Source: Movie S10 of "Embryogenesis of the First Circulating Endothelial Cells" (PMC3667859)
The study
The authors make time-lapse recordings of living transgenic quail embryos around the stages when blood flow begins, and ask where Tie1-positive cells are located, where they come from and how they behave.

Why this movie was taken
It gives a closer, confocal view of a small-calibre (capillary-sized) vascular bed than the wide-field recordings. The embryo is Tg(tie1:H2B-eYFP), incubated to about stage HH12 and then cultured outside the egg on a heated stage. Green is nuclear YFP driven by the Tie1 promoter, which marks endothelial and endocardial cells and also some early blood-forming cells; vessel walls and plasma are not labelled separately. Single panel, one thin optical section (20x/0.5 objective), so nuclei can leave the plane of focus. One frame every 3 min, 15 frames; no clock is printed. The red arrow marks one Tie1-YFP cell chosen by the authors; yellow arrowheads, where present, mark other fluorescent objects. Scale bar 50 µm.

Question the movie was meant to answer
How, if at all, do individual Tie1-YFP cells in this vascular bed change position over time, and do they differ from one another?

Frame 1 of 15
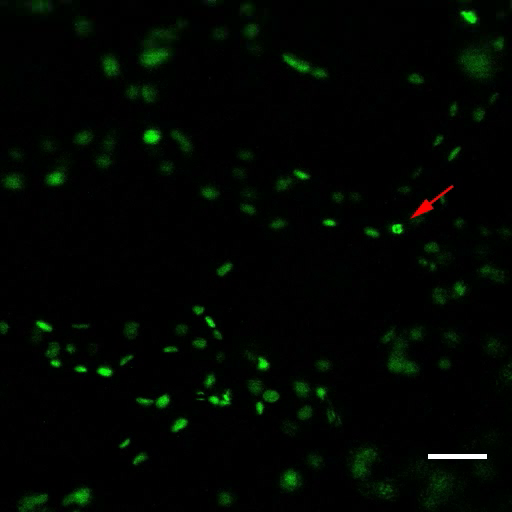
This is a young capillary plexus in a quail embryo at about HH12, around the time the heart starts to drive blood through vessels that assembled in place. Endothelial cells form thin tubes around plasma, and the Tie1 promoter puts H2B-eYFP on their chromatin, so each signal is a nucleus; walls and lumens must be inferred. Many nuclei are oval or elongated and line up in strings and arcs, as expected of cells flattened along vessel walls. The large nucleus-free areas between them are probably avascular islands of the mesh, although a wide lumen would also look empty.

The arrowed cell lies near the end of one such string, beside an elongated neighbour. Its nucleus is compact, rounder and bright, about 10 µm across, with a dim centre and clumped rim. That could mean a rounded cell in or on the vessel, an early blood-forming cell that also expresses Tie1, a cell entering mitosis, or a dying cell with condensing chromatin; one frame cannot decide. Dim, blurred nuclei elsewhere probably lie above or below the section.

The test is whether Tie1 cells hold their places in the wall, crawl along it, or travel within the lumen, and whether neighbours behave alike. No movement can be judged yet.

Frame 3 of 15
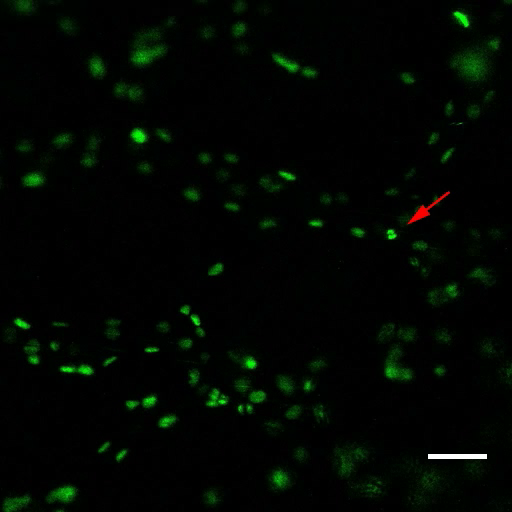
Tie1 cells are already moving differently within a plexus that is itself shifting. Nearly all nuclei are displaced the same way, those farther from the arrowed cell's end of the field somewhat more, so the sheet is being carried and slightly stretched by growth, contraction or stage drift.

Against this background the arrowed cell moves independently: its distance from its elongated string neighbour grows from about 22 to 28 µm, partly because that neighbour slips back by 2–3 µm. Nearly all of this happens in the first 3 min; afterwards the cell rides with the tissue. Crawling, or a brief push along the vessel, would both fit. Its clumped chromatin becomes distinctly lobed without clean separation, so mitosis and fragmentation both remain possible.

A second, unmarked cell travels faster. In the upper string a nucleus frees itself from one it overlapped and runs about 15 µm in each step, near 5 µm/min, while nuclei on both sides hold their places; it probably moves over the wall rather than in it.

In a lower string, one endothelial nucleus closes on its neighbour by about 5 µm, consistent with migration along the wall. Nearby, a bar-like nucleus becomes two parallel bars, probably metaphase to anaphase. Thin streaks present in single frames are probably cells carried by flow during the scan.

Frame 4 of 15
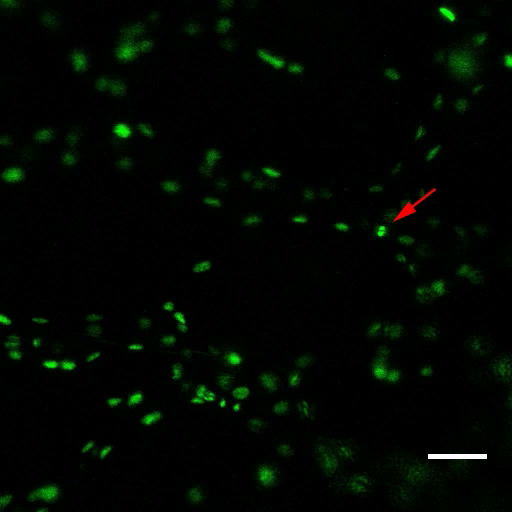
The arrowed Tie1 cell is travelling along its string again, so its movement is stop-and-go. Nuclei on both sides shift together with the drifting plexus, but this cell lags by about 4 µm. Its gap to the elongated neighbour behind grows by about 6 µm, because that neighbour also slips back by 2 µm, and the next nucleus ahead comes about 3 µm closer. Advancing while its neighbours keep their order fits crawling along the wall, or intermittent pushing or rolling by plasma. At little more than 1 µm/min relative to the tissue it is not floating freely in flow. Its chromatin now forms two bright, touching lobes without clear separation, so division remains unproven.

The faster cell in the upper string covers another 15–18 µm and now overlaps the next resident nucleus, so two signals there become one; its speed is unchanged as it meets that cell.

The other probable mitosis has advanced: its two chromatin masses move from about 8 to 13 µm apart and become more compact, supporting anaphase and showing that wall-building cells are also multiplying. A very faint, long streak along the lower plexus is probably another cell in flow.

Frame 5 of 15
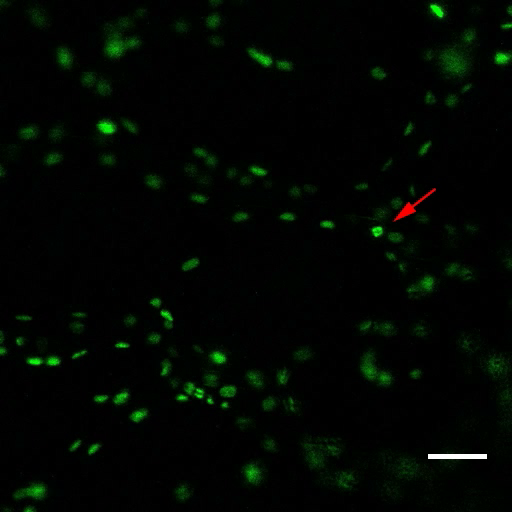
The arrowed Tie1 cell keeps advancing along its string, and this second consecutive step in the same direction makes directed travel more likely than a brief shove. While the plexus continues to drift and stretch, the cell gains about 6 µm on it, roughly 2 µm/min. It ends about 9 µm farther from the elongated neighbour behind, which again slips back by about 3 µm, and 7 µm closer to the one ahead. Crawling on or within the wall fits, but slow rolling under plasma flow would too, and a thin streak about 30 µm long just beside it is probably a cell carried past by flow. Its two chromatin lobes now look like a compact ring with a dim centre, which argues against the lobes being separating daughters; a nucleus turning in the section is a simple alternative.

The faster cell emerges on the far side of the resident nucleus it had overlapped, now about 11 µm beyond it, so one Tie1 cell has passed another that stayed put.

Most neighbouring strings keep their order. The probable anaphase masses widen only slightly, to about 13–14 µm, suggesting that separation is nearly complete. Beside them, two parallel bars resolve within a tight cluster, possibly another division, though motion during scanning can stripe a nucleus.

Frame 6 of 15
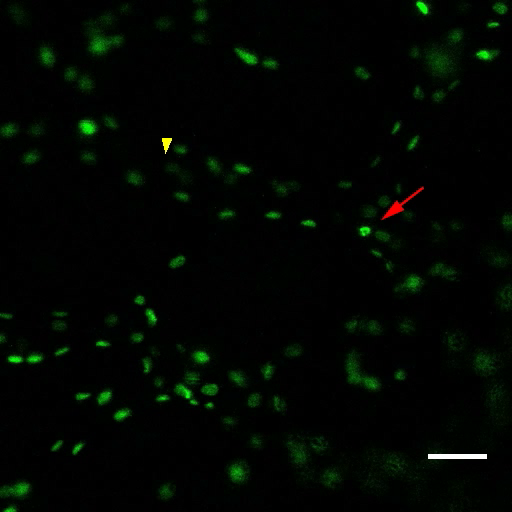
The arrowed Tie1 cell has mostly paused. It keeps the same spacing, about 15 µm, from the neighbour ahead and moves nearly as far as surrounding nuclei in the drifting plexus. Its gap to the neighbour behind still widens, from about 43 to 48 µm, but mainly because that elongated cell slips back by about 3 µm toward the next nucleus in its string. Pair spacing alone therefore overstates the arrowed cell's travel. Stop-and-go crawling, or lodging against another cell after rolling, would both fit. Its compact ring of chromatin persists without splitting, weakening the case for mitosis.

The faster cell in the upper string does not pause. Its nucleus has gone from beside the resident it passed and now lies about 16 µm farther along the vessel, a step like its earlier ones, so continued travel is a better explanation than one nucleus leaving focus as another enters. Two Tie1 cells in neighbouring strings therefore move in the same general direction, but not in time with each other.

The probable anaphase masses hold at about 13–14 µm, consistent with completed separation. The neighbouring parallel bars do not separate further, so that second division now looks doubtful.

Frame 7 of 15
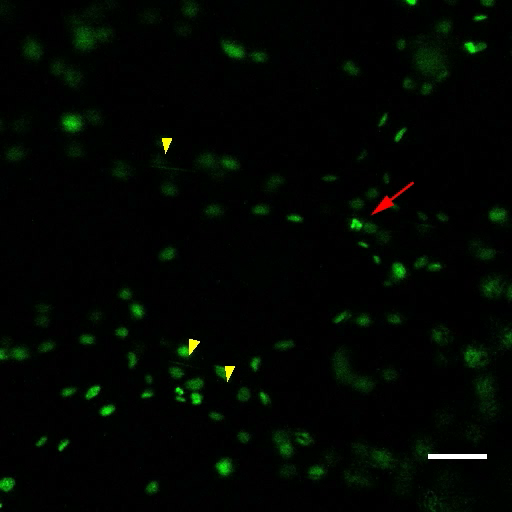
The arrowed Tie1 cell resumes its advance along the string, so the pause was another brief stop. The plexus is carried by about 12 µm while this cell lags by about 3 µm, roughly 1 µm/min. Its gap to the neighbour ahead falls from about 15 to 12 µm, and the gap behind grows from about 48 to 51 µm, partly because that neighbour slips back slightly. The cell was therefore not firmly lodged. Crawling on or within the wall fits, with slow rolling still possible. Its chromatin changes from a ring to about three bright, touching clumps, which favours a lobed nucleus over dividing daughters.

The faster cell slows, covering only about 6 µm, as it nears a bright elongated resident in the upper string, so it too moves unevenly.

Thin, scan-line streaks about 20–40 µm long near the arrowheads probably come from cells swept through the vessel by flow, so fluorescent cells here appear to move at very different speeds. The two nuclei beside the lower arrowheads merely ride with the tissue.

The plane of focus shifts at this step, and the two daughters of the probable anaphase can no longer be singled out in the tight lower cluster. Their earlier separation still makes a completed division likely.

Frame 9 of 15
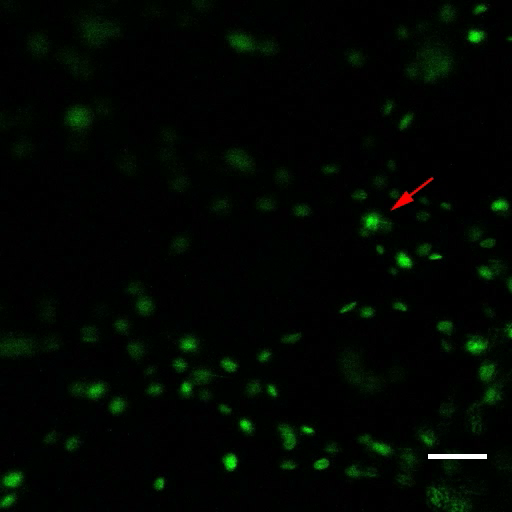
The arrowed Tie1 cell makes its longest continuous run so far and is now passing its neighbours. The plexus shifts only about 8 µm, and its drift reverses, while this cell gains roughly 10–11 µm on it, nearly 2 µm/min across both steps. Its gap to the neighbour behind grows from about 51 to 59 µm. The nearest nucleus ahead, which holds its place in the tissue, becomes merged with its signal, and a small elongated nucleus beside it falls behind. Passing over cells that keep their places suggests it is moving on the luminal or outer face of the wall, by crawling or slow rolling, rather than sitting in file. Overlap and changing focus hide its chromatin.

The faster cell in the upper string does the same: it merges with the bright elongated resident, and by the end the joint signal reaches beyond that nucleus on its far side.

Longer streaks, about 30–70 µm, appear beside all three arrowheads midway, with others in an unmarked vessel farther along the lower plexus, and are gone by the end. The arrowheads probably mark these streaks, which are probably flowing cells. All slant the same way along their vessels, as one common flow direction would produce. Most other nuclei merely ride with the tissue.

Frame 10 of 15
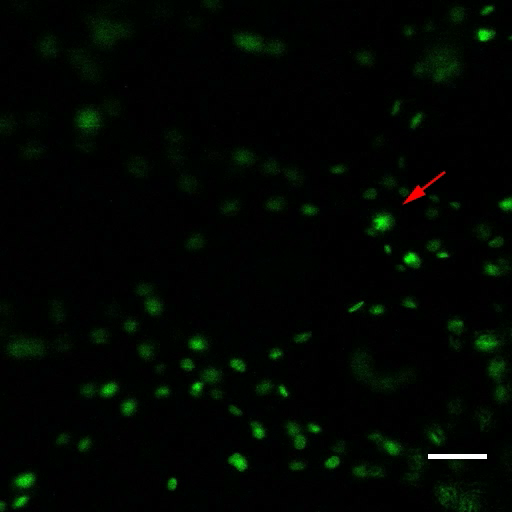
The arrowed Tie1 cell has paused again, so its long run ended as another bout of stop-and-go travel. It moves about 9 µm with the drifting plexus, as surrounding nuclei do (6–9 µm), and stays about 60 µm from the elongated neighbour behind. It still lies over the resident nucleus it is passing, so contact with that cell may have halted it, but transient adhesion to the wall would fit too. A dim nucleus on its trailing side stays about 12–13 µm away, whereas the faint signal on its leading side is no longer distinct, through overlap or loss of focus. Its chromatin is one broad, notched mass without daughters, giving no new support for division.

In the upper string, the single elongated signal is replaced by two nuclei about 24 µm apart: the bright resident, still in its place, and the faster cell, now clear of it on the far side after a step of about 12 µm. It has therefore passed a second resident without taking it along.

In the lower cluster, touching lobes now resolve as two nuclei, but separation is too slight to establish division. No long flow streaks appear, so flow is sampled only intermittently.

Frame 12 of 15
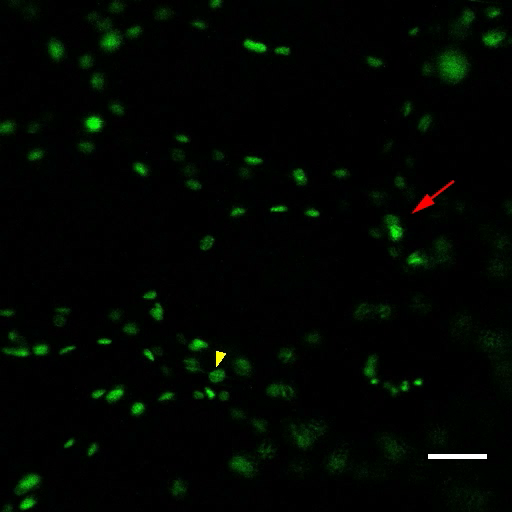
The arrowed Tie1 cell is travelling again, so its last pause was temporary. Its gap to the elongated neighbour behind grows from about 62 to 68 and then 71 µm, while the bright nucleus ahead comes closer, from about 39 to 28 µm. That is roughly 1.5 µm/min, again fitting crawling or slow rolling. A dimmer nucleus now separates from it on the trailing side. It lies exactly where the resident that was once next ahead has stayed in the tissue, so the arrowed cell has overtaken that neighbour and the pair are not daughters. The dim nucleus beside and behind is left further back.

The faster cell in the upper string closes on a third resident and merges with it, having moved about 16 µm in 6 min.

In the lower cluster, one elongated nucleus is first replaced by two about 15 µm apart, possibly a division. The focal level then shifts, so this pair cannot be followed reliably. The shift resolves a blurred arc, already present, into small bright bodies: apoptotic fragments or endothelial nuclei seen edge-on. A faint streak near the arrowhead may be another flowing cell.

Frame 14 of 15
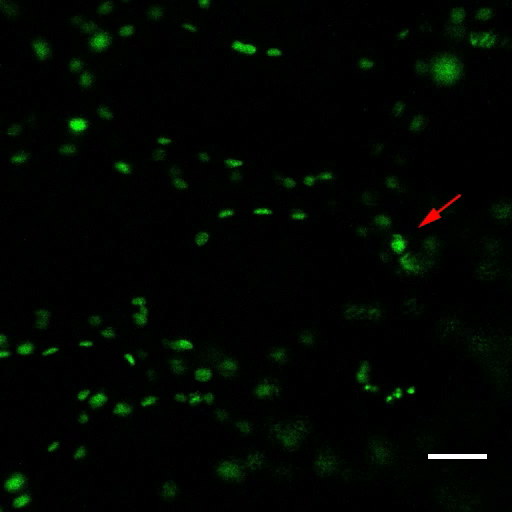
The arrowed Tie1 cell makes the fastest run of the movie so far, gaining about 14 µm on the tissue in 6 min, about 2.3 µm/min. It keeps to the oblique course it has gradually taken away from its original line, along the curve of nuclei ahead, so it appears to be following the vessel. It frees itself completely from the resident it overtook, their spacing growing from about 11 to 18 to 24 µm. That neighbour simply rides with the plexus, supporting a passing cell over a daughter. The gap to the bright nucleus ahead closes from about 28 to 20 µm, mostly in the first 3 min. The path fits crawling on the wall, with slow rolling still possible.

In the upper string, the merged signal resolves into two nuclei, about 10 and then 17 µm apart. The one that stays with the tissue is the third resident; the other is the faster cell, which has come up from behind, passed it and now moves toward the next nucleus. Its arrival from outside argues against a division here.

Beside the lower arrowhead, the faint streak becomes a clear one about 50 µm long, then vanishes, strengthening the case for a cell in flow, far faster than either travelling cell.

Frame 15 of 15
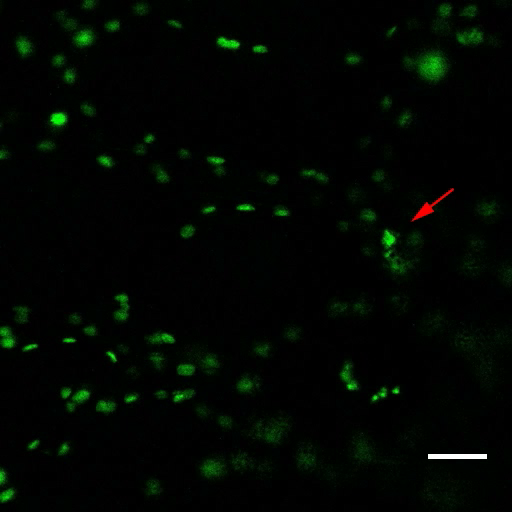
The arrowed Tie1 cell nearly stops again, ending the movie in stop-and-go travel. It rides with the drifting plexus and gains only about 2 µm on the resident it had passed, close to measurement error. The nucleus ahead loses its compact arc and spreads into irregular clumps reaching back toward the arrowed cell. It could be fragmenting in apoptosis, distorted by motion during the scan, or replaced by other nuclei entering focus.

In the upper string, the faster cell leaves the third resident well behind, as the gap there widens from about 17 to 31 µm. Two similar nuclei now lie close together ahead. Either it has come up against the next resident or, more probably, overtaken it, since the nearer of the two lies where that slowly back-slipping resident was expected. Most other nuclei, and the small bright bodies in the arc, are simply carried along.

Overall, most Tie1 cells hold their places, at least two move along strings at micrometres per minute and pass residents, and brief streaks suggest others travel in flow. The arrowed cell ends about 94 µm from the neighbour it began beside, partly through stretching and that neighbour's slippage. Crawling remains likely; rolling is not excluded.

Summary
Around HH12 the quail capillary plexus is still rearranging as flow begins. Endothelial cells line narrow tubes, and their Tie1-driven H2B-eYFP nuclei form strings around nucleus-poor spaces. Over 42 min the whole bed drifts and stretches by about 14% along one axis, so cell movement has to be judged against neighbours. The drift reverses for a time after 21 min and the focus shifts near 18 and 33 min; whether tissue or operator caused this is unknown.

Most nuclei keep their order and ride with the tissue. The arrowed cell travels in bouts: it advances in the first 3 min and at 6–12 min, pauses near 15 min, runs at 15–24 min, pauses at 27 min, makes its longest and fastest run at 27–39 min and nearly stops at 42 min. It curves gradually off its first line and overtakes the resident once next ahead. Measured against the elongated pair in the upper plexus it gains about 54 µm (about 49 µm after allowing for stretch), averaging 1.2–1.3 µm/min. Its old neighbour slips about 24 µm the other way, which, more than stretching, adds to their separation.

A second, unmarked cell runs the length of the upper string, about 160–170 µm at 4 µm/min, passing at least three residents. Streaks at 12, 18–21 and 36 min suggest other cells carried by flow. One lower nucleus very probably divides between 3 and 9 min, a bar splitting into two compact masses that stay 13–14 µm apart; other possible divisions were not confirmed.

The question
Tie1-YFP cells differ clearly. Most hold their places while the tissue carries them. Some wall cells shift locally at about 0.5–1 µm/min. At least two pass resident cells, the arrowed one in stop-and-go steps (compare frames 1, 5, 7, 12 and 15; pauses at 6, 10 and 15), the upper one more steadily and three times faster (frames 2, 3, 5, 6, 10 and 14). Others probably travel in flow, appearing only as streaks during a scan (frames 7, 8 and 13).

The movie answers the question partly. It shows differences in displacement well, but not how cells move: without labelled walls or plasma, crawling and slow rolling cannot be separated. Frames 3 min apart cannot track flowing cells, and focus changes make some identities uncertain.

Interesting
1. The upper traveller merges with each resident nucleus and reappears beyond it, leaving it in place. It is probably moving over the luminal face of the wall by rolling or leukocyte-like crawling. I am confident of the path, less so at the overlaps and the last frame, and unsure of the mechanism. Faster z-stacks with plasma dye, then stopping the heart, would test it.

2. The first three nuclei of the arrowed cell's original string draw together, spanning about 80 µm at first and 61 µm at the end, while both travellers go the other way. All flow streaks slant alike; with an ordinary top-down scan, flow would run with the travellers and these wall cells would be moving upstream. In this quail line, chains in one vessel segment can move in opposite directions and aortic endothelium moves against flow (PMC2939056), as endothelium does in other vessels (PMC4401640). The shortening is fairly certain, the explanation speculative. Mapping flow and Golgi polarity would test it.

3. An isolated Tie1 cell between the two main strings closes on the upper string, from about 58 to 25 µm, almost all after 15 min and against the stretch. It may be migrating along a connecting vessel or joining another one. Membrane-labelled z-stacks would show its path.

4. The arrowed nucleus shifts between ring and lobed forms without dividing, and clumped chromatin lies just ahead of it at 42 min. It could be a blood-forming cell, a phagocyte or a dying cell. Confidence is low; fixing the tracked cell for CD45, VE-cadherin and cleaved caspase-3 would help.

